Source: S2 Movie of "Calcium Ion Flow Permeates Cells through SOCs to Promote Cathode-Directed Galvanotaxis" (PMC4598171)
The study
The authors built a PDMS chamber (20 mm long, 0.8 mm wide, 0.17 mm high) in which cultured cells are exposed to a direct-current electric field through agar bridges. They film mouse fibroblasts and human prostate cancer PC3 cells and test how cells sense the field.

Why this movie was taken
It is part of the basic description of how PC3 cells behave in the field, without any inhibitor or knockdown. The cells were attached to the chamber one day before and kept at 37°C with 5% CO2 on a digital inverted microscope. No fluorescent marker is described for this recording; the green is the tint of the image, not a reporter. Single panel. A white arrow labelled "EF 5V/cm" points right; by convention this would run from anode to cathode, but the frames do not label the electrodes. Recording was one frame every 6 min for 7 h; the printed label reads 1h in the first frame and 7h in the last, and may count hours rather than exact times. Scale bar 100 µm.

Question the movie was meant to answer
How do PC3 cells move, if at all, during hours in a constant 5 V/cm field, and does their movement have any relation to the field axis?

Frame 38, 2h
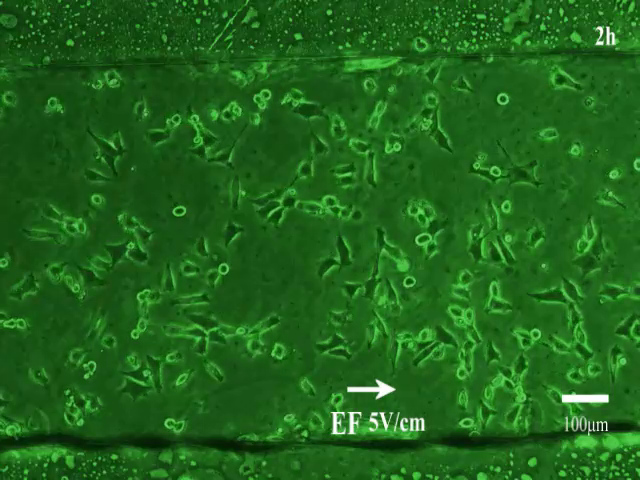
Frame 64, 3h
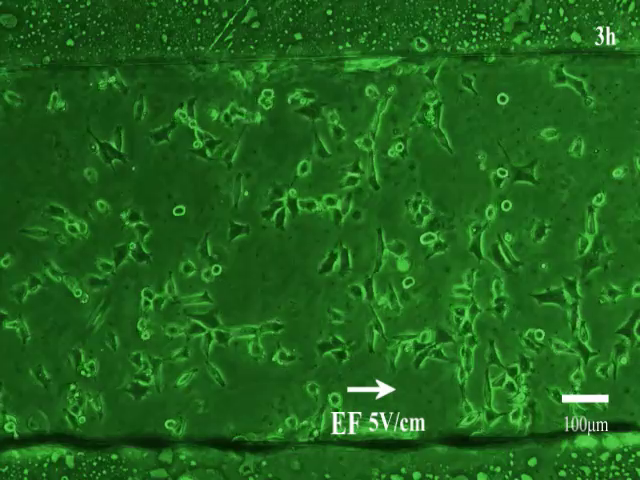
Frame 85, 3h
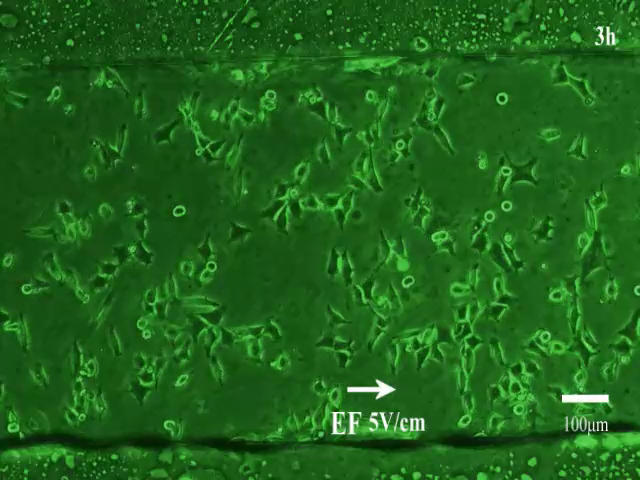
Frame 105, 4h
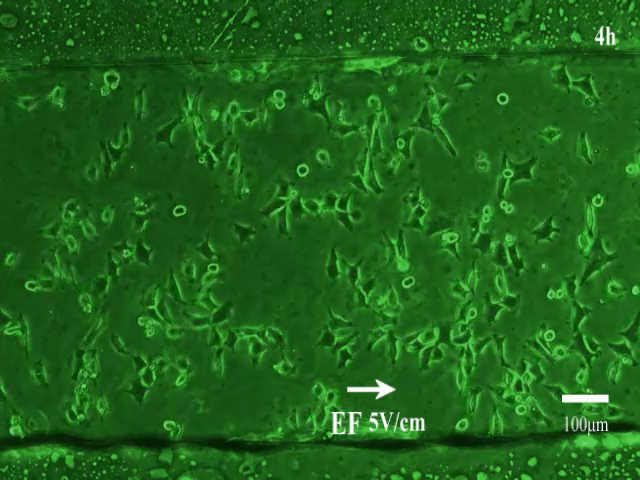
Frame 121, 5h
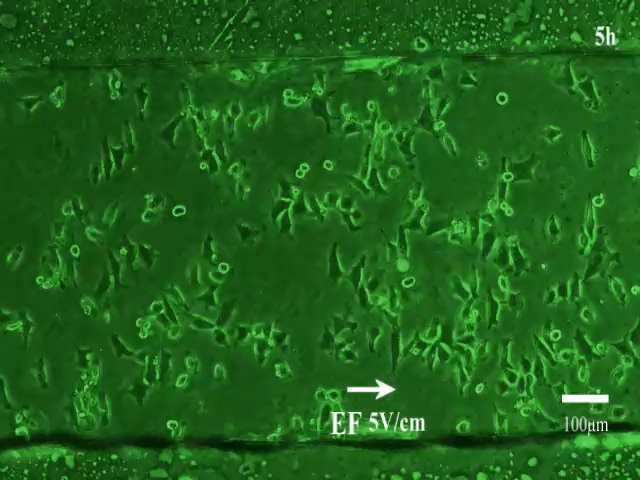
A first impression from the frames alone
Two rounded PC3 cells move downfield for hours, then nearly stop when they fragment. Seen: two rounded, phase-bright cells move along the arrow. By eye on the contact sheets, each covers roughly 50 µm or more, which matches or exceeds the population average. One turns lumpy near frame 114 and settles by about frame 121. The other, round from the first frame, has already slowed before it turns lumpy near frame 150, and afterwards it hardly moves. A smooth round cell close to the first one stays in place throughout. Inference: the notes treat shifts of round cells as possible passive pushing. Uniform flow should not spare a neighbour, and it would not obviously stop at death. So galvanotactic travel may not need a spread shape, and could run on blebs, cortical flow or small hidden adhesions. Alternatively, each round cell may ride on a spread neighbour, or the dead cell may simply stick. I find no mention of this in the background; whether it is new is unknown.

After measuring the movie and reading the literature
Two round cells probably carried by spread neighbours
Two round prostate cancer cells do drift along the electric field for hours, but each touches a spread neighbour and moves largely in step with it, and neither stops at the moment it breaks up.

PC3 cells crawl toward the cathode in a steady field. The first reader saw two round cells travelling with them, apparently stopping when they broke up, and suggested that galvanotaxis may not need a spread shape.

What would decide this cannot be tested here: the movie has no adhesion or membrane marker, no field-off PC3 recording and no independent repeat, since the S7 control panel is this same recording.

The travel is real in 2 of 2 cells. After correcting a small wall drift, each moved about 54-55 µm, faster than the field average. A smooth round neighbour stayed put.

The link to death fails in 2 of 2. Cell 2 slowed to about 3 µm/h some 25 frames (about 50 min) before it turned lumpy and did not change afterwards. Cell 1 turned lumpy near frame 109, and its remains seem to have advanced for about 45 min more, though its centroid is then uncertain. Two cells give no rule about death.

Both cells touch a spread cell during their journey. Step by step, each moves with that neighbour, with correlations of 0.77, 0.61 and 0.91 in patches that avoid the ring. No nearby moving patch matched these (0 of 64 in three windows), and 5 of 540 distant ones did, all for cell 2. When cell 2 slowed, the neighbour's mid part slowed while the field did not.

The evidence has limits. Near patches beside cell 2 reached 0.90, almost the partner's 0.91. Neighbour patches moved slower than the round cells, so the pairs are not rigid. A third round cell touching spread cells throughout moved only about 22 µm in 7 h, and across the field contact does not predict round-cell speed. Two other round cells without a visible carrier moved at about 10 µm/h, though they changed shape and may have been weakly spread. I therefore give carriage about 65%, for these two cells only; which cell pulls is inferred.

Passive drift is unlikely: several round bodies never moved, and round-like objects in the SKF96365 panel showed little net drift under the same field.

The source paper plots only average speeds. Even if the round cells were self-propelled, blebbing carcinosarcoma cells are already known to electrotax (PMC4749172). What remains new is small: two probable passengers, and a caution that tracking every nucleus may count passengers as migrating cells.

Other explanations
1. The two cells propel themselves (blebs, cortical flow, hidden adhesions) beside neighbours, about 20%. For: non-rigid pairs; two other phase-bright round cells without a clear carrier moved downfield at 10.5 µm/h (frames 123-174) and 10.6 µm/h (frames 18-72). Against: shared stepping and slowing with the touching cell; the two isolated cells were lumpy or spread before, and one became larger and less bright later, so may be weakly spread.
2. Round and spread cell both respond to the field and pull on each other, or the round cell drags the spread one, about 12%. Not separable here.
3. Passive drift by flow or electrophoresis, about 2%. Against: round cells at (502,99), (179,210) and (410,282) stay within about 1 px for most or all of the movie; round-like objects in the SKF96365 panel have median drift 0.6 µm/h (137 tracks) versus 2.7 here (136 tracks; detector also counts spread cells).
4. Stage drift or frame handling, <1%: wall-corrected, stationary neighbours.
Separate claim, death halts motion: 0 of 2; not supported, but two cells cannot rule it out.

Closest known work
PMC4749172 (opened) is nearest: weakly adherent, spontaneously blebbing WC256 carcinosarcoma cells migrate cathodally in 1-3 V/cm fields, with ROCK, MLCK and myosin II needed. Same: electrotaxis without lamellipodia, so the first reader's mechanism is known in principle. Differs: an adherent blebbing line moving at µm per minute and plated to avoid contact, versus occasional round PC3 cells at about 10-20 µm per hour touching neighbours. Left as new: only the probable carriage of two round PC3 cells in a field, a small instance of contact-coupled motion.
PMC12044391 (abstract opening only): contact and velocity alignment in corneal cell electrotaxis; different cells, no round passengers.
PMC9582662 (abstract opening only): model of cell-cell interactions in osteoblast electrotaxis.
Six searches found no paper on round passengers in a field; this is not exhaustive.

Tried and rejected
A contact score against speed gave a weak correlation (r = 0.24, 133 one-hour windows); low-contact windows (0.03-0.1) averaged 5.1 µm/h and next higher-contact ones (0.1-0.2) 1.2, so contact does not generally predict round-cell motion (the detector also picks up spread cells). A stricter list of 18 ring tracks (one of them the diffuse bright blob) had 4 above 5 µm/h: cell 2, the contacting cell at (502,172), one with intermittent contact and one isolated for most of its track. Cell 1 did not enter that list (its ring score fell just short). Five listed ring tracks that look like divisions (25, 29, 33, 49, 65) moved -17, +7, -9, 0 and -11 µm, suggesting that roundness alone does not give downfield travel; division was judged by eye. Centroid tracking of cell 1's neighbour failed after frame 106 and NCC tracking of cell 1 failed at its shape change (score 0.56); neither was used there. Fragmentation was judged by eye, in these two cells only. Cell 1's oval or two-ring form may be long mitosis or two overlapping cells.

